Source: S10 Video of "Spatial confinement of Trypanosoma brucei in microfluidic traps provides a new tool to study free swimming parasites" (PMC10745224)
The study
The authors made PDMS-on-glass chips carrying arrays of small structures ("traps") of different shapes, loaded them with live cultured procyclic-form Trypanosoma brucei (the tsetse-fly stage, about 20-25 µm long, with a single flagellum), and filmed how the parasites behave in and near them.

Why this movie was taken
It is cited in the part on several parasites sharing one trap. It is a single bright-field view, without fluorescent markers, of one V-shaped trap outlined in the frame; the paper calls the angle of the V its "corner". The line is not stated for this movie (probably the parental line 2913, without knockdown), nor is the trap version (probably long arms, 78 µm, 44° angle, 6 µm high). There is no continuous flow after loading. The printed clock runs from 00:00:00 to 00:07:20 over 23 frames; read as h:min:s this is about 20 s per frame, but the format is not stated. No scale bar.

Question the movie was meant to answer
Where are the parasites relative to the trap, how do they move, and does their position change over time?

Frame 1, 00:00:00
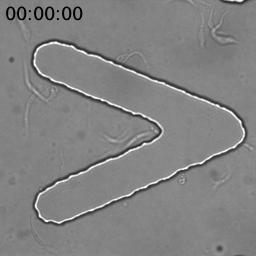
These are procyclic *Trypanosoma brucei*, slender cells stiffened by a corset of microtubules beneath the membrane, each with a single flagellum attached along most of its body. From other work, waves usually start at the flagellar tip and run toward the base, driven by dynein motors on the axoneme and shaped by the paraflagellar rod. They bend the whole cell and pull it forward, flagellum first, while reversed beats help it tumble and reorient. In the tsetse fly, the parasites swim through confined spaces bounded by tissue, so walls are a normal part of their surroundings.

The V tests whether a wall geometry can hold swimmers without flow pushing them in. A cell sliding along an arm could be guided into the corner and stay while it keeps beating, but reversal or turning could free it.

At the start, the corner is already occupied: one parasite lies along one arm with an end at the apex, and a second, curved and fainter, lies just behind it. Others lie around the arm tips, along the outer walls and in the open chamber. None is visible inside the outline, which is probably solid PDMS. Their bends fit flexible, beating cells, but one frame cannot show motility, swimming direction or whether the corner cells are retained.

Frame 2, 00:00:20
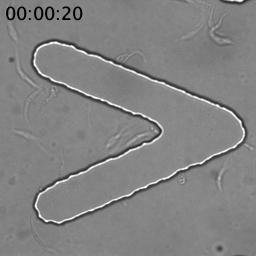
The two parasites in the corner are behaving differently. The one along the arm keeps its place with an end at the apex and barely changes shape. Its neighbour, a shallow curve before, now lies obliquely beside it, still just behind the apex. If this is the same cell, its beating flagellum has probably swung the body around without carrying it out. Twenty seconds spans many beats, so an exit and replacement could go unseen, and the still cell could be wedged, stuck to a surface or beating weakly.

Outside, cells near the upper arm tip shift away from the wall and rebend, and the one below the outer arm reorients. Another slender cell now lies at the mouth of the V. From other work, procyclics swim several micrometres per second, enough to cross much of this field between frames. Many cells here shift less, which suggests turning or adhesion, but continued occupancy does not yet prove trapping.

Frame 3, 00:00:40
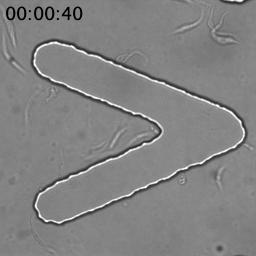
A third parasite now seems to lie within the V. A faint, wavy cell has appeared along the same arm as the corner pair, behind them, while the slender cell at the mouth is gone. The simplest link is that this cell swam inward by roughly a body length, an easy distance in 20 s, and met the arm; identity is uncertain across the gap, and another cell could have come from elsewhere. A wall can turn a random approach into a slide toward the corner, but whether this cell is heading inward is not yet visible.

The corner pair stays: one cell still ends at the apex, and its oblique neighbour bends a little but remains beside it. The neighbour's reshaping fits continued beating without net progress.

In contrast, the long cell by the upper arm tip has moved away from the wall, so contact with a convex end does not hold it. Two kinds of resident remain outside the corner. The looped body on the upper outer wall barely changes, so it may be dead, stuck or debris. A faint cell just under the upper arm tip swings its free end while the other stays beside a granular clump, which looks like tethering of a live cell. Staying put is therefore not unique to the corner.

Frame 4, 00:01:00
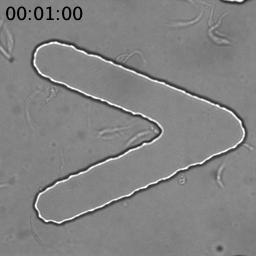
The parasites in the V are still moving, but the corner keeps its innermost occupant. That cell again lies along the arm with an end at the apex, bending only slightly. Its neighbour, if the same cell, has swung further and now points nearly along the V's midline, with much of its body farther from the apex. Flagellar beating can turn a body like this, so nearness to the corner does not fix a cell's orientation.

The wavy third cell is no longer at its place on the arm. It may have swum out, or come alongside the neighbour, where two faint, roughly parallel outlines now lie. Either way, wall contact did not hold it there for 20 s.

Outside, the long cell near the upper arm tip and a body beside it move on toward the field edge, away from the trap, so the convex tip has released them. Another cell appears at the field edge, near the V's open side. The looped body on the upper outer wall still does not move, while the cell under the upper arm tip and the one below the outer apex rebend where they are. Adhesion or tethering thus still competes with geometric trapping.

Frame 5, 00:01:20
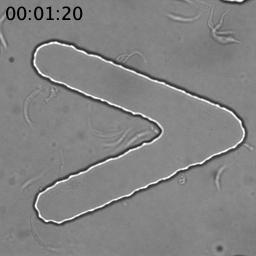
The parasites nearest the corner are still beating and reshaping without leaving it. The innermost cell keeps one end at the apex, and its body stays along the same arm. Beside it, the neighbour that pointed along the midline has swung back toward that arm and now carries an S-shaped bend, as a flagellar wave would produce. Fainter curved outlines nest behind it, so at least one more cell probably shares the corner, or one cell blurred as it moved during the exposure. The crowded bodies lie roughly parallel, perhaps aligned by the wall and by contact.

A slender cell now lies in the mouth near the lower arm tip, while the one at the field edge has gone; probably it swam in. By the upper tip, the paired bodies have moved still farther out, nearly leaving the field. Beside the edge of a neighbouring trap, a branched group of bodies or flagella rocks by a small fraction of a body length without travelling, perhaps joined or dividing cells. A slender cell next to it lies stretched out to one side, with its near end still close to the group. Cells can therefore stay in place without a concave corner, though other surfaces are near.

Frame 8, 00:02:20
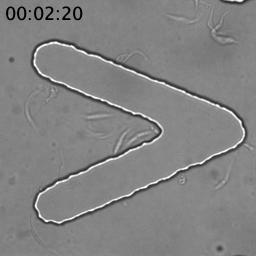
The V seems to gain an occupant by active swimming. The slender cell at the mouth is probably the one that appears progressively deeper over the minute, bending on the way, and now lies straight beneath the upper arm, roughly halfway in. Its advance of about a body length or less per 20 s is slow for a free procyclic swimmer, so it probably turns and pauses as it goes. With no continuous flow, flagellar propulsion is the likeliest cause, though residual drift is possible.

Deeper in, the innermost parasite still ends at the apex. Its neighbour loses its S-bend and stands obliquely with one end on the lower arm, reoriented but not gone. The faint curves now lie apart from this pair, favouring an additional cell, probably out of focus, over motion blur. Four cells may therefore share the V.

Outside, the bodies that had moved off the upper arm tip leave the field. The cell below the outer apex first straightens, then kinks sharply and swings one half sideways while the half nearer the wall stays, so it is alive or pliant but does not travel. Others also stay, so entry is better supported than retention by the corner.

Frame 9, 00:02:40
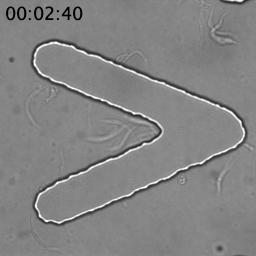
The parasites in the V rearrange most strongly so far, and several now converge toward the corner. A body lies along the upper arm close to the apex, where none lay 20 s ago. It may be the straight cell, which swam deeper and met the wall, or the former innermost cell, which swung across the corner. That long-standing occupant no longer shows clearly along the lower arm; only faint texture remains there and at the apex. If it pivoted or left, it was not firmly stuck, but a shift out of focus could also hide it.

Behind them, the oblique neighbour stays near the lower arm with its wall-side end bent back, and a longer curved body now reaches toward it, probably the faint cell coming into focus. Overlapping bodies suggest that beating cells now deflect one another as well as the walls.

Outside, one cell beside the branched group has left its place, and the one below the outer apex rebends, while others stay. Crowding in the corner is clearer than lasting retention of any individual.

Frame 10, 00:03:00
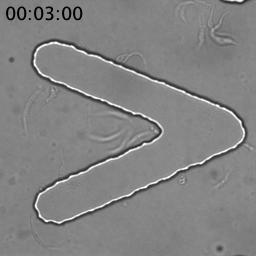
The corner is occupied again along the lower arm, while the cell under the upper arm backs away or is replaced. A body with one end near the apex again follows the lower arm, where only faint texture showed 20 s ago. The former innermost cell probably stayed and came back into focus, or swung across and returned, though the oblique neighbour could also have slid inward. The bright specks at the apex may be its end or attached material.

The upper-arm body now lies farther out, less than a body length from its earlier place, so reaching the corner does not hold a cell there. Behind, the long curved cell bends more but keeps its position, and the bodies along the lower arm form a shallow S, as beating cells pressed against wall and neighbours might.

Outside, the cell below the outer apex fades and shifts, perhaps leaving focus, and two slender bodies appear beside the branched group. Occupancy of the V persists while its members rearrange.

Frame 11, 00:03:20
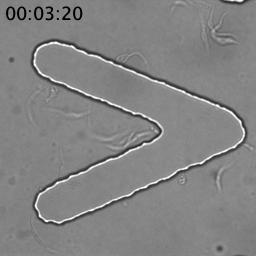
One parasite is probably swimming back out of the V while the others pack against the lower arm. The cell under the upper arm near the corner is gone from there, and a wavy body now lies about a body length nearer the mouth, away from both walls. If it is the same cell, it has been moving outward for 40 s, so wall contact near the corner did not hold it. Its finer end seems to point toward the mouth, as expected for flagellum-first swimming, but the flagellum is not resolved. If it entered flagellum first, it must have turned round inside the V; reversing the wave is the other known way out, used by tsetse-stage cells caught in narrow folds of the gut lining (PMC5570225).

In the corner, one cell still reaches toward the apex along the lower arm. Its neighbours bend more sharply, and the long curved cell now nests closer behind them, so crowding by beating bodies may hinder their turning and exit.

The cell below the outer apex is now distinct and strongly curved, which supports a focus change rather than departure. The branched group stays, so retention is still not unique to the corner.

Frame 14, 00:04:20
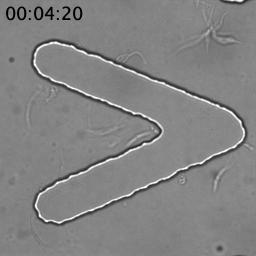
The swimmer that was heading out has probably escaped, while the cells deeper in the V stay and rearrange. Within 20 s it is gone from the V and a slender body lies at the field edge beyond the mouth; then that body is gone too. If it is the same cell, it entered, reached the corner and left under its own propulsion, so the geometry delays some swimmers without sealing them in.

Near the apex, the group first bends sharply, then blurs, and ends with one cell clear along the lower arm. The long curved cell behind it flattens and now lies slightly nearer the mouth. The oblique neighbour is reduced to a faint patch, so it may have left focus or departed. The changing shapes argue against rigid wedging, but not against tethering at one end.

Outside, a new cell comes in at the field edge beyond the branched group. In the next frame a long body extends from the group on its far side, while the group's slender neighbour is still there, now crossing it. The long arm is therefore probably the incoming swimmer passing over or touching the group. The cell below the outer apex only rebends, so persistence remains possible without the corner.

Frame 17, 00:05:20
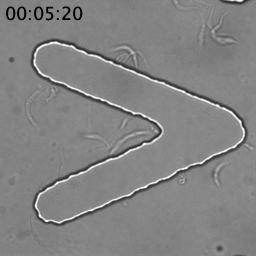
The parasites in the corner keep rearranging without clearly leaving. A second body reappears beside the innermost cell along the lower arm, so the oblique neighbour had probably only left focus. It then bends into an S and reaches toward the upper arm, as a beating cell could while the walls confine it. By the end, one long arched body runs to the apex and a short segment lies under the upper arm, perhaps the in-focus part of another cell. Behind them, the long curved cell reverses its bend and points one end at the lower arm.

Outside, the swimmer that reached the branched group has probably moved on. The group loses its long arm, a slender body appears between it and the outer upper wall, and a bright cell then lies against that wall and arches over the motionless loop already there. These positions continue the line along which the cell entered the field, favouring one swimmer crossing the chamber by less than a body length per 20 s, though identity is uncertain. The group and its own slender neighbour stay behind. The swimmer's slowing shows that a flat outer wall, or what is stuck to it, can also detain a cell outside the corner.

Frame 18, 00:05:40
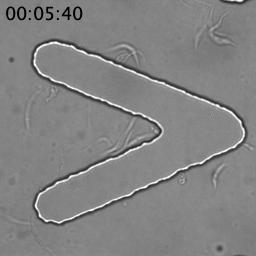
At least one parasite now spans the V from arm to arm while another keeps the innermost place. The short segment under the upper arm is now continuous with a long oblique body reaching toward the lower arm, so it was probably part of another cell, as suggested. A second oblique strand runs beside it: a second cell, or a fold or flagellum of the first. The innermost body lies closer along the lower arm, still reaching the apex. Cells braced across the gap could block a neighbour's exit, but this is a guess, since each may lie at a different height.

The bright specks at the apex stay put as the bodies change, which favours attached material over a cell end. Behind, the long curved cell shows only a short hook, probably by coiling or leaving focus.

Outside, the cell by the upper tip straightens, the slender one beside the branched group bends, and the arched pair stays. Long residence and beating still occur without the corner.

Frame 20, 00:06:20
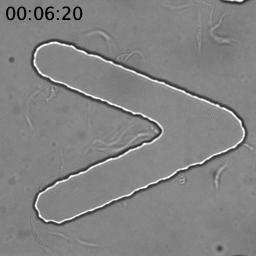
The corner parasites have given up the arm-to-arm posture and now lie nearly parallel along the lower arm, with at least one still reaching the apex. The oblique body first swings off the upper arm, then it and its neighbours stretch into wavy outlines extending toward the mouth. Because that bracing lasted less than 20 s after it was seen, it is unlikely to be a lasting block to exit. The aligned waves fit beating flagella confined by the wall and neighbouring bodies; synchronized beating cannot be judged at this interval. The hooked cell has probably uncoiled into this bundle, but its identity is lost in the overlap.

Outside, one slender cell passes the lower arm tip in two steps, each more than half a body length, and continues along the outer side without entering. On the upper outer wall, the swimmer that arched over the loop hardly moves for one more frame, then shifts by over half a body length toward the arm tip, while the loop stays as it was. The outer wall therefore delayed that cell for only about a minute, whereas the corner keeps its group, although the cell below the outer apex also remains.

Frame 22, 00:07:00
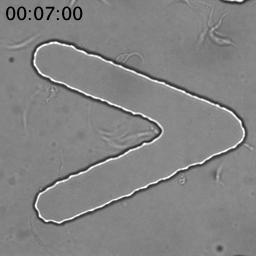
The parasites in the corner keep their places at the apex while their mouthward ends swing apart and regroup. The bundle along the lower arm first splays, one body lifting toward the V's midline and another angling back to the lower arm, then draws closer to the corner as several curved strands fanning from a common region. At least one cell still reaches the apex. Mobile rear portions with a steady inner end fit cells beating into the corner, but equally cells tethered there; overlap prevents a reliable count.

Outside, the cell that left the upper outer wall passes the arm tip in two steps of about one body length each, roughly 1 µm/s if it is a normal 20-25 µm cell. It continues outward instead of rounding the tip into the V, so a convex end does not hold a swimmer. The slender cell below the lower arm also goes, by swimming off or leaving focus. The slender cell beside the branched group tilts until it touches the group and looks like an extra arm, favouring a cell that pivots while staying close to one place.

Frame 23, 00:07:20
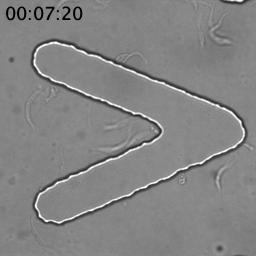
The corner parasites spread apart again but remain deep in the V. The fan resolves into one S-curved body, running from the lower arm toward the apex, and a shorter segment angled between the arms, perhaps the in-focus part of a second cell. Such reshaping within 20 s fits active flagella, so the group is neither inert nor rigidly wedged, though an end could still be tethered.

At the mouth, the faint, straight cell bends into a clear arc without going deeper. One end has stayed beside the granular clump under the upper arm tip all along while the rest swings, so this cell is probably tethered there. The glider at the upper tip has gone, probably swimming on. The slender cell beside the branched group swings back off it and stands separate again, supporting pivoting about one end.

Over the movie, the corner stays occupied for more than seven minutes while one swimmer probably entered and left. This suggests leaky retention by geometry, but cells persisting outside, some apparently tethered, and uncertain identities leave adhesion possible.

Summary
Procyclic *T. brucei* swim by flagellar beating that bends the whole cell. Walls can redirect these swimmers, so a V may guide them into its corner without flow. At 00:00:00, two parasites already lie near the apex. From 00:00:20 to 00:01:20, the innermost cell keeps one end there while its neighbour swings and takes an S-bend. By 00:02:20 a slender cell has probably swum in, and about four cells may share the V. At 00:02:40 bodies converge on the corner; by 00:04:00 one swimmer has probably turned or reversed and left. The rest regroup: a cell spans the arms at 00:05:40, bodies lie parallel along the lower arm by 00:06:20, and they fan apart by 00:07:20. Outside, one swimmer probably crosses the chamber from 00:04:00, pauses about a minute on the upper outer wall and passes the arm tip by 00:07:00, while other cells rebend or pivot in place and a looped body on that wall hardly moves. Flagellar forces, walls and neighbours probably shape these rearrangements; the frames are too sparse to show beating itself.

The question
The movie answers this partly. Position is clear: at least one parasite occupies the corner, mostly along the lower arm, in nearly every frame, although at 00:02:40 only faint texture marks that place. Others lie in the mouth, along outer walls and in the open chamber. Positions do change: entry is likely from 00:01:20 to 00:02:20, exit from 00:02:40 to 00:04:00, and reorientation in the corner is evident at 00:01:20, 00:05:40 and 00:07:20. How they move is only inferred, because 20 s spans many beats. Retention by geometry is plausible but unproven: identities are lost between frames, and cells also persist outside the corner.

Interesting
1. Two cells stay in place without a corner yet keep changing shape. The one below the outer apex alternates between a faint oblique posture (00:00:00, 00:03:00) and a clear arc (00:01:20, 00:05:40, 00:07:20). The one under the upper arm tip swings its free end throughout, its other end beside a granular clump. One end may be tethered, so not all residence is geometric trapping. Moderately sure, if each is one cell. Test with anti-adhesive coating, fast imaging and a motility-defective line.

2. The branched group beside the neighbouring trap only rocks, while a slender cell next to it pivots: upright at 00:00:00, swung to one side from 00:00:20 to 00:02:20, upright again by 00:03:00, tilted onto the group at 00:07:00. The extra arm at 00:04:20 is probably a passing swimmer, because the slender cell is still there. The pivoting is fairly sure; an attached end is a guess, and the group could be dividing or adhering cells. Test with fast imaging, DNA stain and a flagellar marker.

3. Corner bodies often lie nested or parallel, inner ends near the apex and mouthward ends moving. Crowding might lengthen residence by hindering turns, or flagella might be held at the apex. Low confidence. Test by tracking differently labelled cells at varied density, comparing V traps with straight walls.

